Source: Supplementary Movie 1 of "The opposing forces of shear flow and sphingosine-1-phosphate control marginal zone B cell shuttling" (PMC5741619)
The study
The authors purify marginal zone B cells (MZBs) from mouse spleen, place them in flow chambers coated with integrin ligands, and test how shear flow, the lipid sphingosine-1-phosphate (S1P) and the genes Arhgef6 and S1pr3 affect their behaviour.

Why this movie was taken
It is the wild-type, untreated (no S1P) condition in a set of eight movies comparing four genotypes with and without S1P. For the matching figure, the chamber was coated with ICAM-1 (2.5 µg/ml) and flow was 3 dyn/cm²; these settings are presumed to apply here. Single panel, wide-field transmitted-light view, 10x objective, unstained cells. The coloured dots and lines appear to be a cell-tracking overlay (the paper used the ImageJ plugin MTrack2); colours seem only to tell tracks apart and are not fluorescent markers. Some cells carry no dot. Flow assays were imaged for about 30 min, but the movie's frame interval and scale are not given, no clock is printed, and the flow direction in the frame is not marked.

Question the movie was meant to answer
How do wild-type MZBs on ICAM-1 behave under shear flow, and do their paths show any relation to the flow direction?

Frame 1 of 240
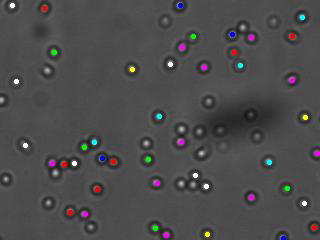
Marginal zone B cells live at the edge of the spleen's white pulp, where blood released from arterioles washes past them, so they must hold their place against drag while still being able to crawl. Known work assigns much of that hold to the integrins LFA-1, which binds ICAM-1, and VLA-4, which binds VCAM-1. S1P, abundant in blood, acts through receptors including S1PR1 and S1PR3 to help position these cells, and Arhgef6 encodes αPIX, an activator of the Rac/Cdc42 GTPases that drive actin remodelling. Here the chamber reduces that niche to ICAM-1 and, presumably, 3 dyn/cm² of shear, with no added S1P. It asks whether LFA-1 engagement alone lets wild-type cells resist flow, whether they migrate, and whether force on those bonds orients their movement.

At the start, several dozen cells lie on the substrate, singly and in small groups, nearly all with a compact, round outline. No clear front and tail shows at this magnification, though thin lamellipodia on unstained cells could easily escape detection. The tracked cells carry only a dot, with no path behind them, so this frame cannot separate firmly adherent cells from loosely settled ones, or show whether any cell has polarised relative to flow.

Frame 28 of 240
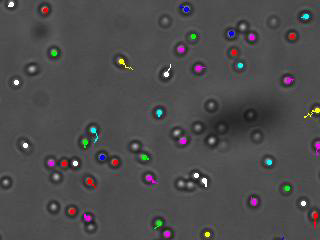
LFA-1 binding to ICAM-1 now appears to hold most of these cells while letting a subset crawl. No cell is seen to sweep away downstream, although a few leave at the field edges. Many cells barely shift, but others travel up to roughly a cell diameter in short, kinked steps. Near neighbours behave differently: one cell climbs away from its cluster while the adjacent pair stays put, and cells head left, right, up or down the field. Drag or stage drift would push cells the same way, so this scatter points to active crawling, probably actin-driven protrusion at the front with integrin bonds made there and released behind. Some movers briefly look elongated, which fits polarisation, though the protrusions themselves are not resolved.

Several paths lean leftward, but too few and too short to establish a bias, and the flow direction is unmarked. The stationary cells could be firmly bound, not yet polarised, or poorly motile; these frames cannot tell which.

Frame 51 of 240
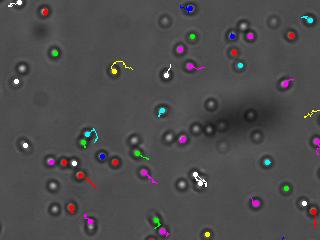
The cells keep crawling on ICAM-1, and the movement now looks intermittent: single cells start, turn and pause on their own schedules. One cell travels left, then bends sharply toward the bottom of the field. Another climbs past its neighbour, then curls back toward it. A cell near the upper right stays put for most of the interval before setting off, while an earlier mover in the upper middle has stalled. Such independent turns argue against passive drag and suggest that each cell repeatedly re-forms its actin-driven front while LFA-1 bonds turn over beneath it.

Several longer paths now run left or up and left, strengthening the earlier hint of a shared heading, but other cells head right or down, so alignment with flow remains unproven. Most cells still hold. One unmarked cell beside the left edge does not: after resting still, it slips about half a cell diameter down the field within two or three frames and is gone in the next, while its whole body was still in view. That is what losing the last LFA-1 bonds under drag would look like, so it probably detached, and its slip hints that drag acts down the field. In the touching group at lower centre, the tracker may have swapped identities, so those paths are poor evidence of migration.

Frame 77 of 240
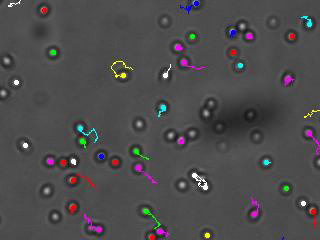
The crawling cells now differ in how long they keep a heading, probably because some hold a stable actin-rich front while others rebuild it elsewhere. The cell that had bent toward the bottom of the field turns again and doubles back to the right, nearly closing a loop. Steady drag could not by itself carry a cell around like that, which strengthens the case for active migration on ICAM-1. Another cell, low on the left, turns from downward to rightward and looks stretched along its new path. Near the centre, an unmarked cell leaves its row, elongates while climbing, then rests rounded against the cell above, as expected if polarity and shape change together.

Several cells persist up and left, including one separating from the group at lower centre, so the shared heading gains some support. Movers going down or right still contradict strict alignment, and with flow unmarked the bias cannot be called upstream or downstream. Many cells barely move, and none visibly washes away.

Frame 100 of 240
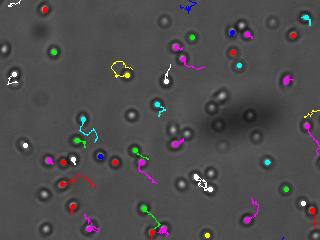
The crawling cells keep redirecting themselves, which suggests that the actin-driven front and the LFA-1 bonds supporting it are still being rebuilt rather than locked in place. In the left-hand pair, one cell climbs away while the cell beneath shifts left, so contact did not bind them together. A cell that had run up and left now turns straight up toward its neighbour, and another, lower right, curves from downward to down-left. An unmarked cell near the centre begins to move noticeably. The former loop-maker only creeps right.

A leftward component now recurs in more paths, whether they also run up or down. The unmarked pair above centre moves up and right, however, and another cell keeps going down, so any directional bias remains loose and its relation to flow unknown.

At lower centre an unmarked cell emerges from the touching group, strengthening the suspicion of mixed tracks there. The sudden path near the left edge is also doubtful, because an unmarked neighbour had just reached that cell.

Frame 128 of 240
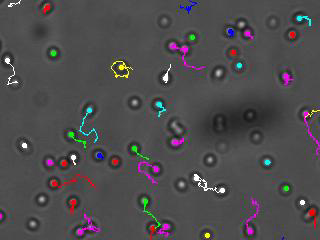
The crawling cells keep migrating and reorienting on ICAM-1, and two now visibly reverse. The mid-left mover that had run up and left swings around and travels right and slightly down, away from the neighbour it had reached. The loop-maker turns up and left, back into its own circuit, so it moves steadily while gaining little ground. Both fit a front that collapses and re-forms elsewhere, although contact with the neighbour might have triggered the first reversal.

Contacts also remain temporary: the unmarked pair above centre separates, one cell climbing with a brief elongation while the other moves down against a different neighbour. The left-edge track now runs up and left, but it belongs to the cell that had crawled in from outside the field. The faint, immobile cell that carried the label first still sits at the old spot beneath the drawn line, so the crawling is genuine while the apparent switch from rest to motion is not.

Most moving cells now gain ground up the field, many of them up and left, but one at lower centre goes right and one at lower right goes down. The shared heading is a tendency rather than a rule, many cells barely move, and no tracked cell visibly washes away.

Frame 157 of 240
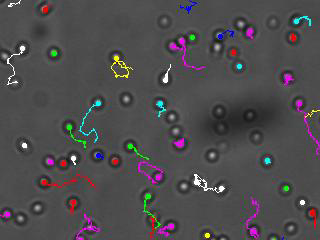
The wild-type cells keep switching between adhesion and crawling, and some that had held still now set off. In the upper-right trio, one long-stationary cell leaves its neighbours and moves left, while an unmarked cell briefly elongates, climbs about two diameters and stops beside it. So at least some stationary cells were not permanently arrested; a new actin-driven front probably broke their pause.

Two unmarked touching pairs, above centre and to its right, resolve into separate round cells. This fits neighbours parting better than division, since each looks full-sized. The loop-maker finally leaves its circuit and climbs, whereas the mid-left cell that had reversed curls down towards its own starting point.

Many movers share an upward component, up-left or up-right, and one still runs left. Near the lower left, however, one cell crawls right while another crawls left towards it, which uniform drag cannot explain. The bias remains loose, with flow unmarked, and no tracked cell visibly washes away.

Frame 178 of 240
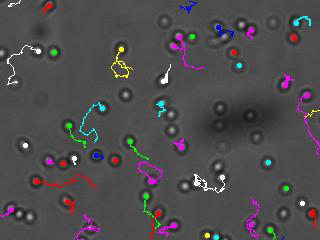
The cells keep rebuilding their crawling machinery on ICAM-1, and reversal can occur without a tracked partner at the contact site: the lower-right cell that had been travelling down now turns back up. The mid-left cell that had been curling back all but closes its loop, and another on the left, after a long climb, bends down and right. Such turns suggest that the actin-driven front and its LFA-1 bonds are re-formed in new places.

Crawlers also meet. At lower centre one climbs while an unmarked cell descends towards it, and near the lower left cells gather into a loose row of three. Opposing approaches cannot come from uniform drag, though attraction between cells is not shown.

An upward component still recurs, including the former loop-maker and two cells near the lower right edge, but headings remain mixed and flow is unmarked. Beside the upper-right trio, the unmarked cell that had stopped there turns right and draws out to roughly one and a half cell diameters, a compact front leading up and right and a paler rear trailing behind. No second cell arrives, so this is most simply one polarised cell, its front advancing while its tail still holds ICAM-1, and it gives no evidence of division. Many cells still barely move.

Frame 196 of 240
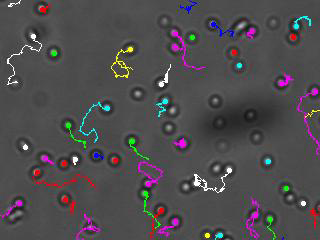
The crawling cells keep re-forming their fronts, and one near the upper left turns just as it reaches a neighbour. It had been heading right toward a stationary cell, then climbs and curls back up and left when the two outlines all but meet, so contact as the trigger is neither shown nor excluded. The long-running leftward cell swings upward, while the former loop-maker veers right. An unmarked cell in the left-centre area moves right about a diameter, briefly oval, then is round again, as expected if crawling and polarity come and go together.

The drawn-out cell near the upper right pulls itself together: its pale rear follows the front, fades and is gone within about ten frames, leaving one compact body that crawls up and right onto a round neighbour. This fits a tail releasing its adhesions and being drawn in, probably by actomyosin contraction, and gives no support for division. The loose row of three opens as one cell leaves, whereas two unmarked cells at lower left press together.

Leftward travel has weakened as a shared theme. The upward component has not: almost every cell that moves far in this interval gains ground up the field, including the lower-right cell that reversed, whether it also drifts left or right. The sideways scatter is loose, but the climb is shared; its relation to flow is still unmarked.

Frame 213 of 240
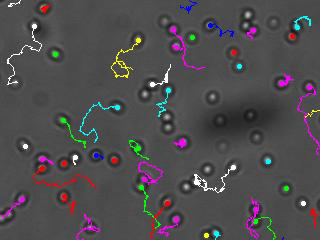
Adhesion to ICAM-1 lets most cells crawl and reorient under presumed flow, but one unmarked cell now probably fails to hold. At lower right it slips about a third of a cell diameter down the field, away from its tracked neighbour, then vanishes mid-field between frames 205 and 206. Abrupt loss suits detachment and rapid removal by shear, perhaps after its LFA-1 bonds weakened, though the escape itself is not caught. The earlier loss at the left edge began with the same downward slip, so drag probably acts down the field; the paper's companion movies agree, as cells there also tend to slip down just before they vanish.

Elsewhere cells still turn independently. A left-centre cell that had been climbing left veers right and doubles back down with no visible contact, which fits a front collapsing and re-forming. Near the centre, a tracked cell moves left while an unmarked one, briefly oval, moves right to meet it; nearby, one cell climbs as its neighbour stretches and descends. The long leftward runner now rises rightward.

The overlapping pair at upper right resolves into two full-sized round cells, again favouring neighbours parting over division. Upward movement recurs in many tracks, and if the slips mark the flow, these climbers are crawling against it.

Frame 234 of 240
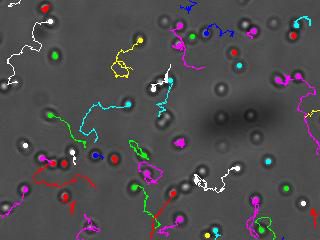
Most longer crawlers now end well up the field from where they started, some up-left and others up-right, despite their detours, so net displacement is fairly consistent even though individual turns are mixed. In other work, T cells crawl upstream on ICAM-1 and lose that heading when LFA-1 binding is blocked on endothelium (PMC6527389), so flow-guided migration is plausible here. The two cells that slipped down the field before vanishing suggest that this climb is upstream, although the flow itself is not marked.

The cells still redirect themselves, probably by re-forming actin-driven fronts. The upper-left climber turns right, while a lower-centre climber leaves its neighbour and turns left. At lower right, two touching cells part, one climbing and the other descending. The left-centre reverser nearly returns to its starting point. The long leftward runner joins the row of cells on the left, another transient contact.

An unmarked cell in the upper-right trio crawls up and nearly out of view. Near the centre, an unmarked cell elongates toward its tracked neighbour until the two are no longer clearly separable, so that track's last bend may be an identity error.

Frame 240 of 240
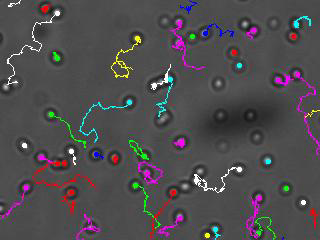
The marginal zone B cells finish as they have behaved throughout, with LFA-1 probably gripping ICAM-1 firmly enough to resist drag while turning over fast enough to permit crawling. In this short interval most cells barely shift. The upper-left climber turns from rightward to up and right, rounding the flank of a stationary cell it has just touched, and a cell low on the left moves right and up. The former leftward runner slides right within its row, away from one neighbour and against the next. The parted lower-right pair separates further, one climbing and the other descending, so each cell still seems to set its own front.

Over the whole movie, longer crawlers end mainly up the field, about four for every one that ends lower, with sideways displacement both left and right. ICAM-1 without added S1P therefore supports adhesion and winding migration with a net heading. Shear could supply that cue: the two cells that probably detached both slipped down the field first, so the climb is most likely upstream. The missing no-flow control still leaves shear as the cause unproven. Few visible losses suggest strong attachment.

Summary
Marginal zone B cells must resist blood flow in the spleen yet stay mobile. Here LFA-1, the known ICAM-1 receptor, probably provides the grip, while actin-driven fronts and bond turnover would permit crawling. Times are frame numbers, since the interval is unknown.

At frame 1 the cells lay round and scattered. By frame 28 a subset was crawling in different directions while many held still. Through frames 51-100 crawlers paused, turned and doubled back; one nearly closed a loop by frame 77. Some long-stationary cells set off by frame 157, so at least some pauses were reversible. Between frames 171 and 190 one cell drew out and then took in its pale rear, the clearest sign of front-rear polarity. Neighbours met and parted throughout, with no convincing division.

Early paths leaned left; from about frame 100 most movers gained ground up the field, drifting left or right, and by frames 234-240 most longer crawlers had ended there. Two abrupt disappearances, after frame 36 at the left edge and after frame 205 at lower right, suggest detachment under shear. Each cell slipped a third to half a diameter down the field just before it went.

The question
The movie answers this largely. Under the presumed flow, wild-type cells on ICAM-1 mostly stay attached, and a subset crawls along winding paths. Independent turns and opposing approaches (frames 77, 157 and 178) argue for active migration over passive drag. Among 26 cells followed for more than half the movie and displaced by about a cell diameter or more, 20 ended up the field and 5 down; others returned near their starting points. At least one label passed between cells (frames 86-88), so single tracks need care.

Flow is not marked, but the slips before detachment point to drag down the field. In this movie and two companions (Supplementary Movies 2 and 5), 10 of 11 measurable abrupt losses were preceded by a downward shift and none by an upward one. The climb is therefore most likely upstream, which agrees with the movie's published description, that wild-type cells migrate up the flow. In other work, T cells also crawl upstream on ICAM-1 and downstream on VCAM-1 alone (PMC6527389). Without a no-flow control, the movie itself cannot prove that shear sets the heading.

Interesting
First, some cells barely move from frame 1 to 240 while neighbours travel several diameters. This could reflect differences in LFA-1 activation, polarity or viability. The difference is clear; its cause is unknown. Active-LFA-1 and viability staining with tracking, plus brief LFA-1 blockade, could separate firmly bound, unpolarised and dying cells.

Second, crawlers loop and reverse yet many gain ground in one direction, probably against flow. A cue may bias turning or run length without fixing each front. I am fairly confident in the pattern, less in the mechanism, because tracks are few and some identities doubtful. Measuring turn angles and run lengths by heading, with flow reversed or stopped and actin imaged live, would test this.

Third, cells meet, form rows and part. One turned as it all but met a neighbour (by frame 196), while another reversed with no neighbour in reach (by frame 213). Contacts are clearly transient; whether they steer cells is uncertain. Comparing turning and contact rates at different densities with simulated non-interacting tracks would help.

